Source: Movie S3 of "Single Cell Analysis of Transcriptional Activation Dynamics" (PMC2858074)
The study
The authors use human osteosarcoma cells (U2OS-derived line 2-6-3) carrying about 200 copies of an inducible reporter transgene at one site on chromosome 1. They switch the transgene on and follow transcription factors in single living cells.

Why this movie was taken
It is one of a series pairing the activator with one other tagged factor. Red: Cherry-tTA-ER, a transiently transfected VP16-type activator designed to be held in the cytoplasm until tamoxifen is added, and to bind repeats in the transgene. Green: YFP-RNA polymerase II, stably expressed. The panels appear to be red (left), green (middle) and merge (right); they are not labelled. Tamoxifen (1 µM) was added just after the first time point. Spinning disk confocal, 100x objective, stacks of 6 planes 0.5 µm apart; one frame every 1.5 min for about 40 min. How the stacks were combined for the movie is not stated. No clock or scale bar.

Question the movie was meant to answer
After tamoxifen, does the distribution of the activator and of RNA polymerase II in the cell change, where, and with what timing relative to each other?

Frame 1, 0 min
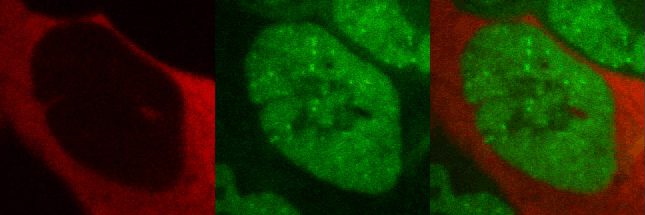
The cell is holding its activator outside the nucleus, so the transgene array should be largely off. Cherry-tTA-ER fills the cytoplasm and leaves the nucleus nearly empty; in such fusions the unliganded ER domain is generally kept inactive by Hsp90-type chaperones. Tamoxifen should release it to enter the nucleus and bind the tet operator repeats, where its VP16-type acidic domain recruits coactivators and the transcription machinery. With about 200 gene copies at one locus, that binding and any recruitment of polymerase should be visible as a single spot.

YFP-RNA polymerase II is already nuclear, spread through the nucleoplasm with many small foci, probably clusters at the cell's own active genes. Its larger voids are probably nucleoli, which use polymerase I. Neighbouring nuclei contain polymerase but no detectable activator around them, as expected of untransfected cells.

One small elongated patch within the nuclear outline holds faint activator exactly where polymerase is depleted. It may be the silent, compact array bound by a little leaked activator, or a cytoplasmic fold pushed into the nucleus, plausible because the envelope is notched on the opposite side. A true array should gain activator above the surrounding nucleoplasm; polymerase arriving there would indicate that the machinery is being recruited.

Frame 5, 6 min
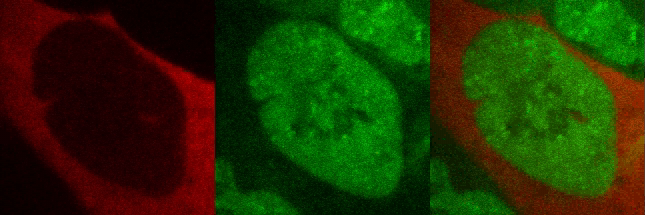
Activator is probably just beginning to leak into the nucleus, but most of it is still held in the cytoplasm. By about 4 to 6 min the nucleoplasmic Cherry-tTA-ER rises from about a tenth to nearly a fifth of the cytoplasmic level while the cytoplasm does not brighten, as expected if tamoxifen is freeing the first molecules for import. The rise is small, and because image noise also increases, it needs later frames to confirm it.

No transgene array has lit up. The elongated patch stands out less against the nucleoplasm instead of gaining activator, and it still excludes polymerase. That weakens the array reading. A cytoplasmic fold remains possible, but a fold should keep its brightness unless the focus shifts, so the patch stays unidentified.

YFP-RNA polymerase II shows no new concentration at any one site. Its small foci soften, probably from bleaching or focal drift rather than genes shutting off. So any activator entry so far precedes visible polymerase recruitment.

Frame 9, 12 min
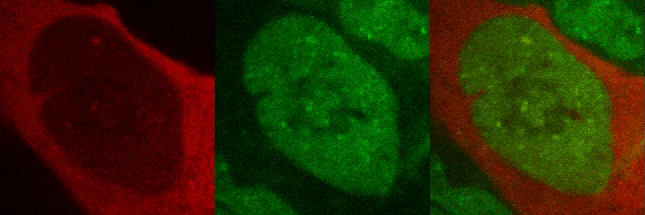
Activator is now entering the nucleus and has probably begun binding the transgene array. Nucleoplasmic Cherry-tTA-ER reaches about a quarter of the cytoplasmic level, supporting the earlier suspicion of import, though the cytoplasm still holds most of it. A compact activator spot near one pole of the nucleus is barely detectable from about 8 min and distinct by 12 min, as expected if the first imported molecules bind the clustered tet operators.

YFP-RNA polymerase II is concentrated at this same spot, already clearly by 8 to 9 min, so here it shows no resolvable lag behind the activator. This could be rapid recruitment by the acidic domain, or an existing polymerase focus. Bleed-through is unlikely, since bright polymerase foci in the neighbouring nucleus, and in this nucleus before 6 min, give no activator signal.

A second, weaker activator spot near the nuclear centre also overlaps polymerase at 12 min, so the array's identity needs persistence to settle it. The elongated patch no longer exceeds the nucleoplasm in activator, although the cytoplasm is still bright and the patch still excludes polymerase. A cytoplasmic fold should have stayed brighter than the nucleoplasm, so that reading is weakened; the patch may instead be a polymerase-poor nuclear compartment.

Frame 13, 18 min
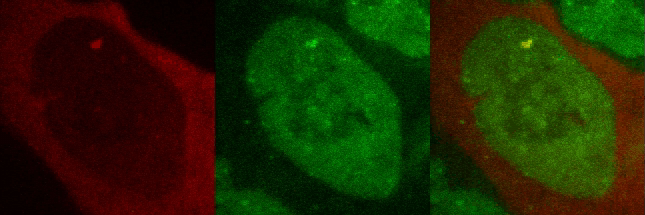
The transgene array has now switched into heavy activator binding, and the machinery is building up on it. The Cherry-tTA-ER spot near the nuclear pole persists in every frame, strengthens from about 14 min and by 18 min outshines the cytoplasm, as expected when imported activator fills clustered tet operators. The central spot noted at 12 min stays faint and does not grow, leaving the polar site as the array. It still coincides with a polymerase focus, so a little activator may also gather where the cell's own genes are active.

YFP-RNA polymerase II stays at the polar site and becomes clearly more concentrated by about 16 min, when other foci do not. That favours recruitment over a pre-existing focus. The main polymerase gain seems to follow the activator's by a frame or two, but brightness flicker makes that lag uncertain.

The spot also grows slightly and turns irregular, possibly early chromatin opening, which VP16 tethering causes at the array in this cell line (PMC3720725), or simply more bound protein. Cytoplasm, nucleoplasm and even the empty space outside the cell dim together by 18 min, so display scaling is likelier than emptying of the cytoplasmic pool. Polymerase presence does not yet prove elongation.

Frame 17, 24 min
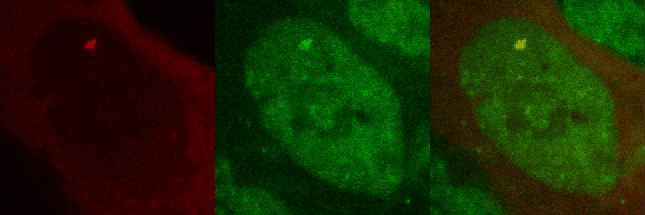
The array is still loading: activator accumulates faster than polymerase, and both stay at the polar site in every frame. Relative to the cytoplasm, Cherry-tTA-ER bound there nearly doubles between 18 and 24 min. The whole activator image dims, including the empty space outside the cell, so display scaling hides this rise and absolute brightness is a poor guide. In other work such activators exchange on and off their sites within seconds to minutes, so this gain may be a shifting balance of binding and release rather than fixed binding.

YFP-RNA polymerase II at the array rises more modestly, by roughly a third to a half relative to neighbouring nuclei, with flicker between frames. Its patch broadens with the activator's, consistent with modest chromatin opening, although more bound protein or coarse image blocks could contribute.

Activator import probably continues. The nucleoplasm looks dark, but it now holds nearly two fifths of the cytoplasmic level, up from about a third at 18 min. The elongated patch still recruits neither protein.

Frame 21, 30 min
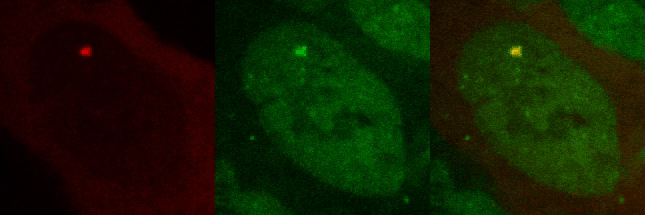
The array keeps loading both proteins. Relative to either the cytoplasm or the nucleoplasm, bound Cherry-tTA-ER rises by about 1.6- to 1.9-fold between 24 and 30 min. The cytoplasm appears to dim, but so does the empty space outside the cell, so much of that fall is probably display scaling. Import also continues: the nucleoplasm climbs from nearly two fifths to a little over two fifths of the cytoplasmic level. The array is therefore not capturing activator as fast as it arrives, and a free nuclear pool coexists with the bound one.

YFP-RNA polymerase II at the array gains about half again relative to neighbouring nuclei, which share the same illumination, so bleaching alone cannot explain it. Continued recruitment, or slower release, fits. No new lag between the two proteins is visible.

The patch becomes rounder by 30 min but not clearly smaller, so the change of shape does not argue against chromatin opening; it may reflect chromatin rearrangement, focus or the coarse image blocks. The array also shifts slightly inward, but nuclear landmarks move too, so directed locus movement is not shown. The elongated patch still excludes polymerase.

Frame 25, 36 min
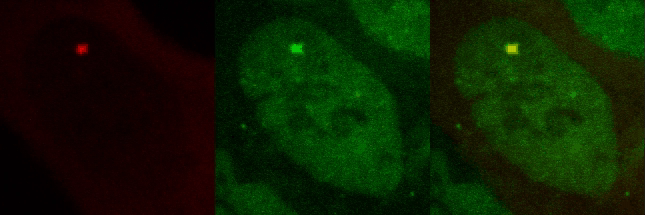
The array is still gaining activator, and polymerase steps up with it. Relative to the cytoplasm or nucleoplasm, Cherry-tTA-ER at the polar site rises by about 1.4- to 1.5-fold between 30 and 36 min. Its displayed brightness hardly changes, because the whole activator image is scaled down, including the empty space outside the cell. The nucleoplasm meanwhile holds at about two fifths of the cytoplasmic level, so import and export may be nearing balance while binding continues.

YFP-RNA polymerase II becomes brighter and fuller at the array, mostly in one step between 33 and 34.5 min, and stays there at 36 min while the surrounding nucleoplasm changes little, so the gain is local. More activator on the genes could be loading more polymerase, or enzymes could be accumulating along them. Paused polymerase would look the same, so productive elongation remains unproven without an RNA signal.

Elsewhere, a small polymerase focus brightens at 33 to 34 min and then weakens without matching activator, so it is probably unrelated to the transgene. The array's small displacement follows the nucleus.

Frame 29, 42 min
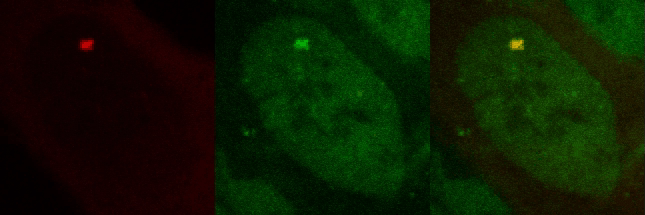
Polymerase at the array has reached a plateau while its activator share still rises, and the switch is sustained to the end of the movie. Relative to cytoplasm and nucleoplasm, Cherry-tTA-ER at the polar site gains roughly another third between 36 and 42 min. YFP-RNA polymerase II looks slightly weaker in the last frame, but the nucleoplasm and neighbouring nuclei dim equally; relative to them it keeps the level reached at about 34 to 36 min. Bleaching or display scaling therefore explains the dimming better than polymerase leaving the genes.

One possible reason is that polymerase loading is limited by promoters or another step while unfilled tet operators still take up activator. The nucleoplasmic activator pool is also steady, at about two fifths of the cytoplasmic level, so the array fills from a constant supply.

Overall, activator enters within minutes and its binding is first detectable at about 8 min; polymerase joins with little or no resolvable delay, and both then persist. Much of the activator stays cytoplasmic, so partial import suffices to load the locus. Whether the genes are producing RNA remains untested here.

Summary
In this cell, an activator held in the cytoplasm moves into the nucleus, binds one gene array and concentrates polymerase there. At 0 min Cherry-tTA-ER fills the cytoplasm and is nearly absent from the nucleus, while YFP-RNA polymerase II is already nuclear, with many small foci. Nucleoplasmic activator rises from about a tenth of the cytoplasmic level to a quarter by 12 min and about two fifths by 30 min, then holds. A compact activator spot near one nuclear pole is first detectable at about 8 min and overlaps polymerase. Polymerase there climbs mainly from about 16 min to about 35 min and then plateaus. The activator's share at the array, relative to cytoplasm or nucleoplasm, keeps rising to 42 min.

Tamoxifen probably frees the ER domain from chaperones, and the activator then binds tet operators and recruits machinery through its acidic domain. Exchange at the array is likely from other systems but is not measured here. The displayed cytoplasmic signal falls strongly, but empty space outside the cell falls nearly in proportion, so display scaling probably explains much of it; bleaching and import may add. RNA production is untested in this cell. In the companion Movie S4, with the same activator, the YFP-MS2 RNA reporter gathers at the activator spot from about 9 min, one to two frames after the activator, so the array can be transcribed on this timescale.

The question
Yes, both distributions change, and the movie answers the question partly. Location is clear: activator enters the nucleus, and both proteins concentrate at one polar site, with no activator spot at 0 min, a distinct one at 12 min and a strong one at 24, 30 and 42 min. The order of first arrival is not resolved, because both proteins first stand out at the site at about 8 min. The activator's strong rise starts at about 12 min and polymerase's at about 15 to 16 min, so polymerase may follow by a few minutes, within brightness flicker. Later, polymerase levels off at about 35 min while activator does not. Recruitment with little delay fits best, but one cell, 1.5 min sampling and possible earlier polymerase limit the claim.

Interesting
1. Polymerase foci lie at or near the future array site at 0 min, before an activator spot is visible. The array may already hold polymerase through leaky activity, or host genes may lie nearby. Confidence is low, because several foci cluster there and the nucleus shifts. Marking the array with a lac repressor fusion before tamoxifen would test this, since this line's array carries lac operators (PMC3720725).

2. As activator enters, its faint nuclear pattern comes to match that of polymerase: it avoids the same voids and gathers weakly at a central polymerase focus from about 10 min onward. This was absent before 6 min, when polymerase was at least as bright, so bleed-through is unlikely. The activator may bind open chromatin or coactivators at the cell's own genes. I am fairly confident of the pattern, not its cause. A version lacking the acidic domain would test this. Polymerase foci lose contrast mainly in the first 6 min, before the array fills, so competition from the array is an unlikely cause.

3. Small bright puncta appear outside the nucleus in the polymerase channel from about 9 min and become more conspicuous later. They could be cytoplasmic polymerase assemblies or autofluorescent lysosomes. Confidence in their identity is low. Imaging cells lacking YFP, with a lysosome marker and polymerase immunostaining, would test this.

